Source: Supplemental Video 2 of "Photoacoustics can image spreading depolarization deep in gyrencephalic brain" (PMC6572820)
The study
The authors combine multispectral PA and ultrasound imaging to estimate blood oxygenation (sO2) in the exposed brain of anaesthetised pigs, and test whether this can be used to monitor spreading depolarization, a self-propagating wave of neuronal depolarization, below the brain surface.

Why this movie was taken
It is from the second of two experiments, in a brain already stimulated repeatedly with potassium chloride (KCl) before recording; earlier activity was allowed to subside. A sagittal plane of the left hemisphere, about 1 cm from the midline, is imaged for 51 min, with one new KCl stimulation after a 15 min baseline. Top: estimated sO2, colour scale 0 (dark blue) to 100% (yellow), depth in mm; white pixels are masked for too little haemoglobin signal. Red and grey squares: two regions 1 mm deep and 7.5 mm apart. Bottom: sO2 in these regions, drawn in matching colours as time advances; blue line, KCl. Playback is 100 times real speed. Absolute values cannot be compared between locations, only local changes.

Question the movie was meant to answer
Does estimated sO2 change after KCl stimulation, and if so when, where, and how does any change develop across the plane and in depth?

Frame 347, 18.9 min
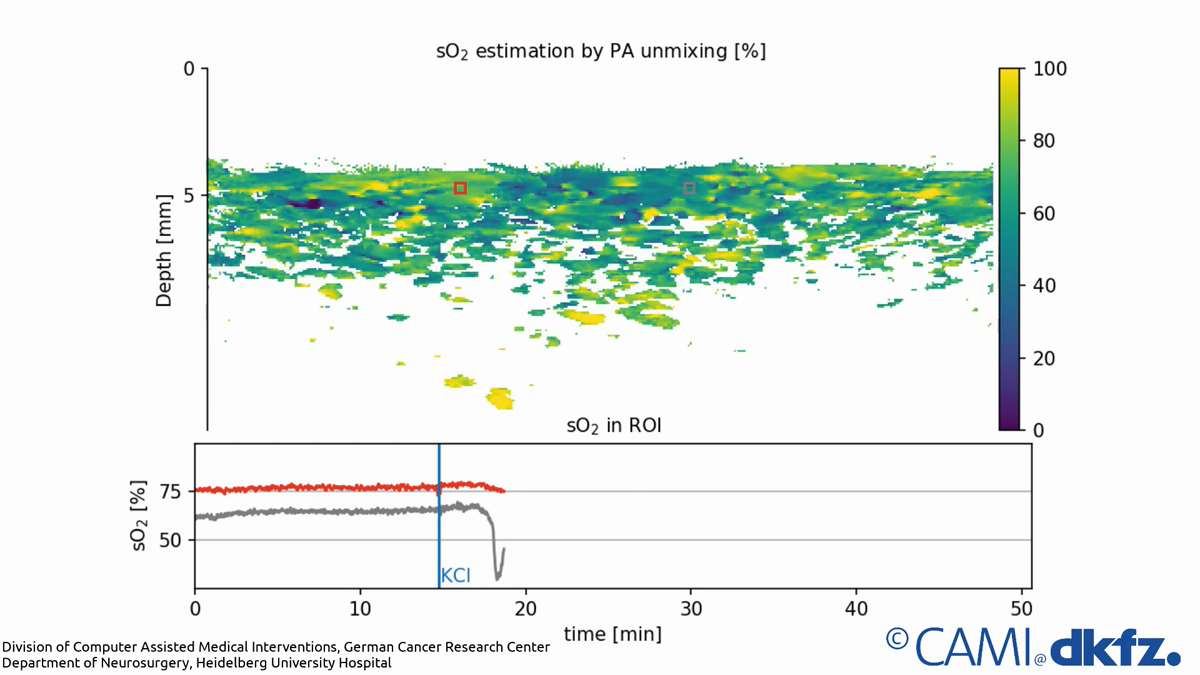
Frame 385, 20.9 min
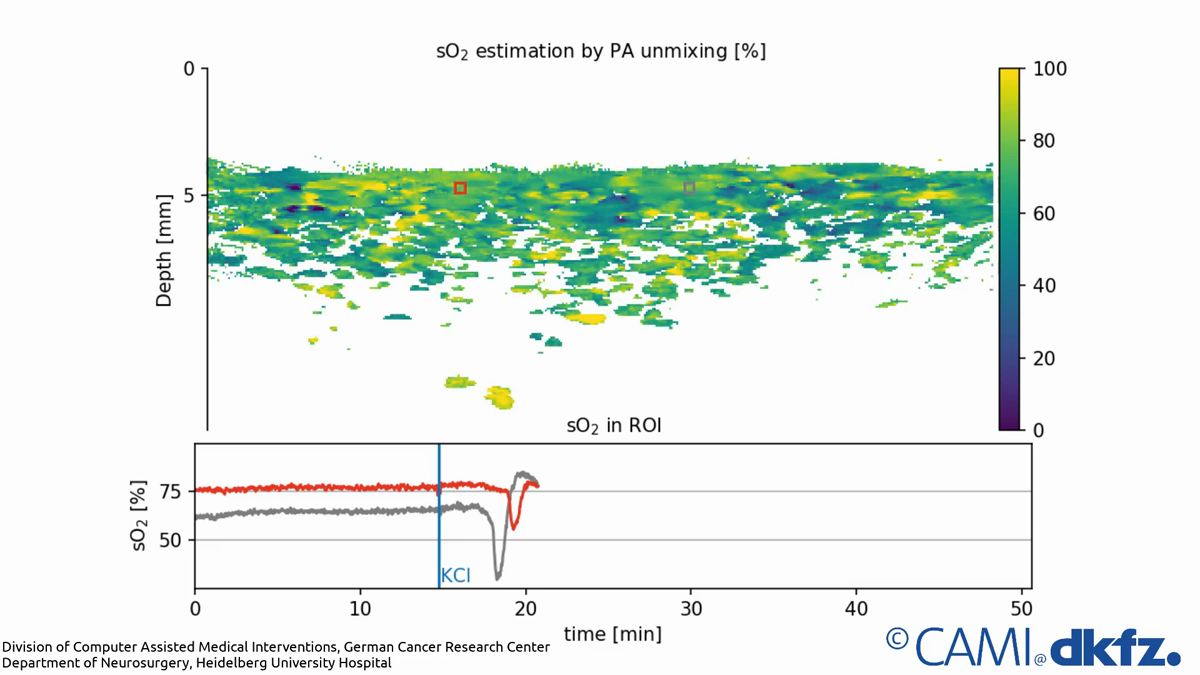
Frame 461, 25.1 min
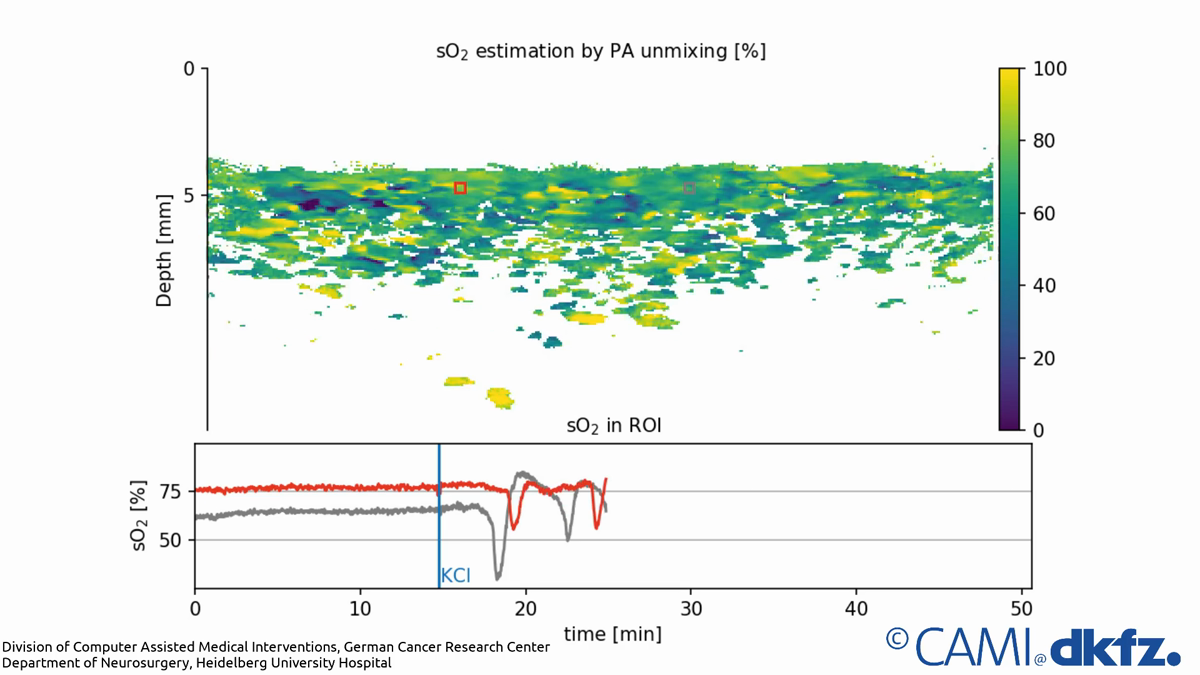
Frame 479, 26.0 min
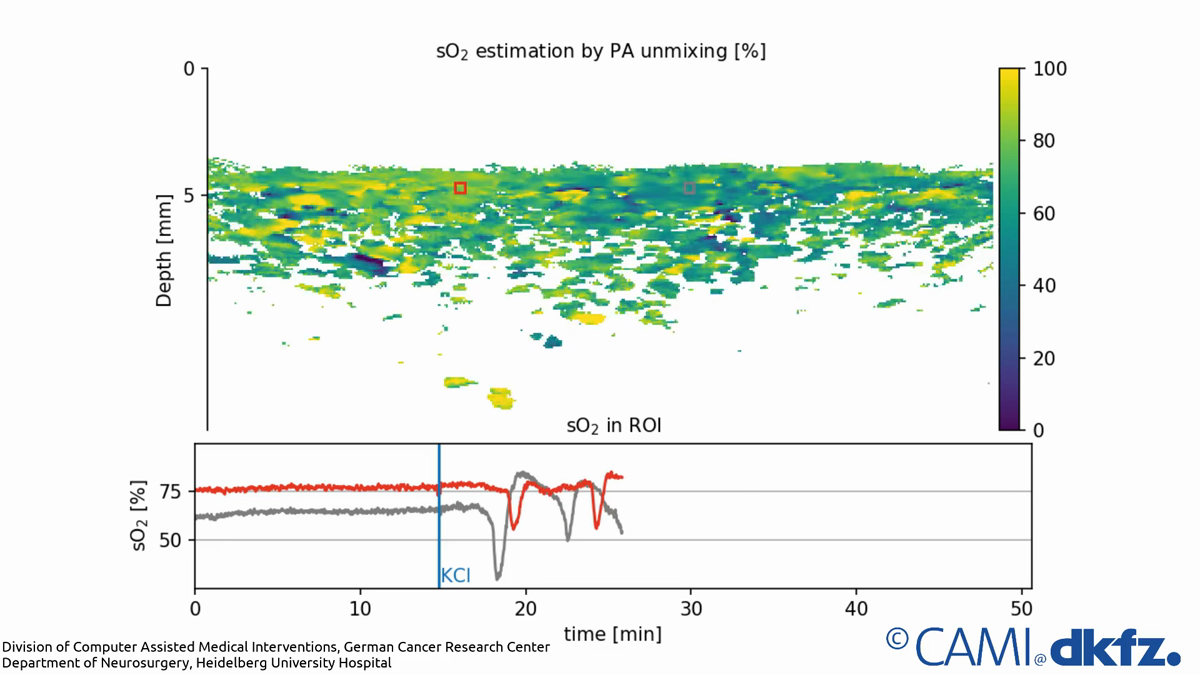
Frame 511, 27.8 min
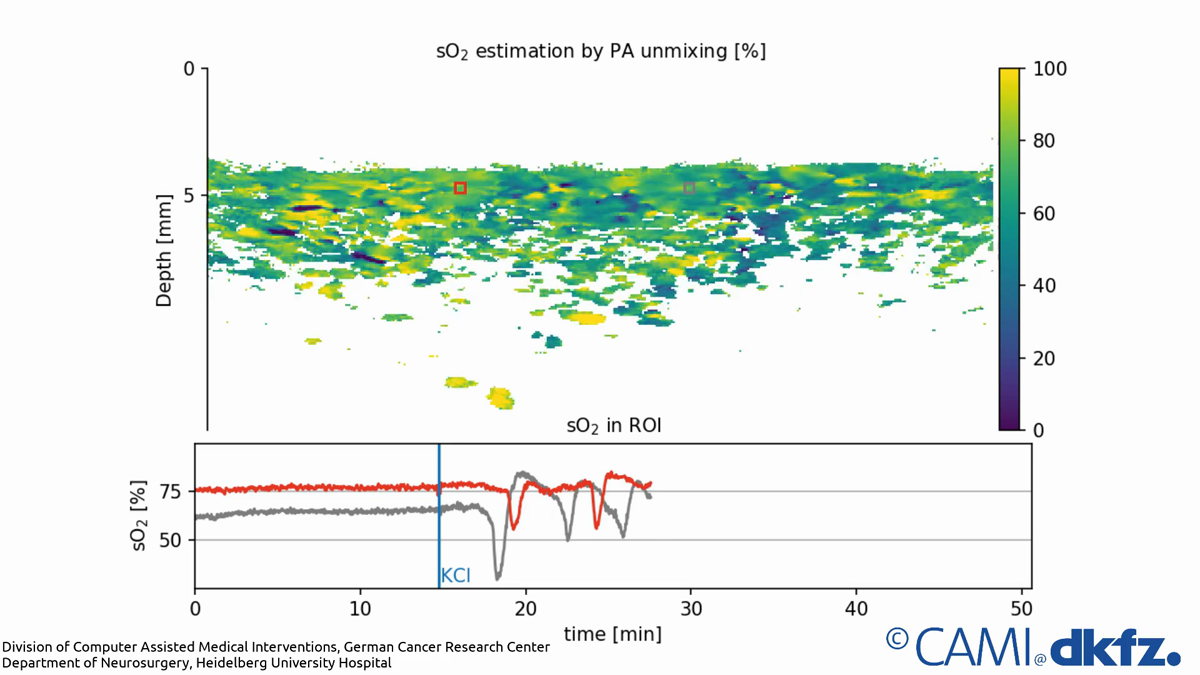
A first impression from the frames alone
Outward and inward passages alternate for five waves, then the order breaks and entry shifts to the other side of the lower-reading site. Seen: in waves 1-5 a deficit runs outward on the far side (starting near 16.5, 20.0, 23.3, 27.4 and 32.6 min) before the lower-reading site reaches its trough (18.3, 22.6, 25.9, 30.3, 35.7 min). The gap from outward start to trough lengthens from about 1.8 to 3.1 min. In waves 6 and 7 no leading outward front is seen. The minimum comes first about 1 mm toward the higher-reading site, and low far-side patches in wave 6 appear only afterwards (near 45 min). Established: circling spreading depolarizations are described in folded brains. Inference: the centre of a circling wave, or a focal source, may have drifted across the imaged plane and so reversed the visit order. Drift of a source below or beside the plane, seen only through blood oxygenation, would be worth documenting. One focus with two unequal paths, one of which later blocks, explains the order too.

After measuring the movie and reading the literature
Repeated brain waves change order after five rounds
In one pig brain, the first five of seven waves of low blood oxygen ran outward on one side and then crossed the middle one to two and a half minutes later, but in the last two this order broke and part of the middle strip was reached from the other side.

After one KCl stimulus this pig cortex produced seven waves of low oxygen. The first reader saw a fixed order in five and a different order in two. The first part holds; the second holds only in part; and the cause cannot be tested from one plane without electrodes or a surface map.

I timed the dip and the recovery in every shallow column. The detector gave nothing in baseline and nearly 400 events of each kind afterwards. In 5 of 5 early waves a deficit appears beyond the grey site, near column 740, and runs outward. About 1.3 min later in wave 1, and 2.2-2.8 min later (troughs) in waves 2-5, another deficit starts at the grey site and runs the other way toward the red site. Outward troughs slow from about 7.4 to 3.9 mm/min; upstrokes slow less.

In waves 6 and 7 no clear outward run comes first. In wave 6 the far side dips after grey; wave 7 has too few far columns. Troughs just beside grey (columns 640 to 699) reverse in 2 of 2, and columns near 550 dip first. But the whole strip does not reverse: its trough gradient is not significant, wave-6 upstrokes still run inward, columns near 580-600 are late, and column 539 has two minima, so a sign flip of -0.9 and -0.7 min depends on taking the earlier one. The strip beyond the red side never changes direction. The reader's lengthening gap is mostly one step after wave 1.

I favour loss of the outward path with another route taken (0.45), because slowing and loss precede the longest cycle. A drifting circling centre (0.20) is less favoured: the far-to-grey delay grows 5-13% while the period grows from 3.0 to 5.4 min, though on four intervals. A second source (0.15) or blurred late dips (0.20) remain. The far side's low plateau, with small dips at 37-39 min, may hide a weak front. Folds or barriers near columns 720 and 540 are inference.

The other animal's single wave spreads both ways from the stimulus and cannot test recurrence. The paper plots the two sites and gives 3-9 mm/min, but has no far-side region and mentions no order change. Block and altered entry of recurrent SD are already modelled, and direction changes already seen. This is a new case of a known kind, in one recording of one animal.

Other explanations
(a) Drifting centre of a circling wave, about 0.20. For: alternating passages with 3-7 min cycles after one stimulus. Against: from wave 2 to 5 the far-to-grey delay grows by about 5-13% while the far-side period grows from 3.0 to 5.4 min; a rigid rotation would stretch both. No gradual shift of the earliest column in waves 2-5; near strip unchanged. n is 4 intervals, so this is weak evidence, and re-entry with one slow link is not excluded.
(b) One fixed focus with two unequal paths, one later blocking: a version of the favoured reading. It is modestly supported by the near-fixed delay; not separable from re-entry here.
(c) A second, out-of-plane focus in waves 6-7, about 0.15. Fits the same late order.
(d) Measurement or haemodynamic effect, about 0.20. For: late dips are broad slow declines, troughs and upstrokes disagree in waves 4-7, and double minima allow either order near 540. Against as a full account: in 5 of 5 early waves a clear outward front exists and in wave 6 the far side dips after grey. Playback drift is excluded.

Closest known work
Nearest opened: PMC3882242 (passages), a model in which slow recovery slows or blocks later waves in a patch, and free ends turn round and enter it, giving spiral and reverberating waves. Same: slowing, block, altered entry. Differs: simulation on a flat sheet.
PMC7393358 (passages): KCl-induced waves in rodents change direction between repeats; cites radial, spiral and reverberating waves in gyrencephalic brain (Santos 2014). Same: direction change between repeats. Differs: surface optics, smooth brain, no re-entry seen.
PMC11816831 (passages): swine SD after venous occlusion, one direction.
Not tested: Santos 2014, likely the nearest experiment, did not appear in searches; James 1999 was not available.
Left as new: a fixed two-step visiting order for five cycles and its breakdown, seen in a vertical plane of pig cortex, in one recording.

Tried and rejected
A clean reversal across the middle strip: rejected, rank tests are n.s. in troughs and inward in wave-6 upstrokes. A strictly fixed far-to-grey delay: relaxed, it grows slightly with other columns. A depth-order change at 650-690: trough lag rises late but upstroke lag does not, not claimed. Movie 1 decodes with a wrong colour-bar range, fixed in a check. HbT arrival times too blurred. Needle site not visible in HbT frames. A check gave no output.

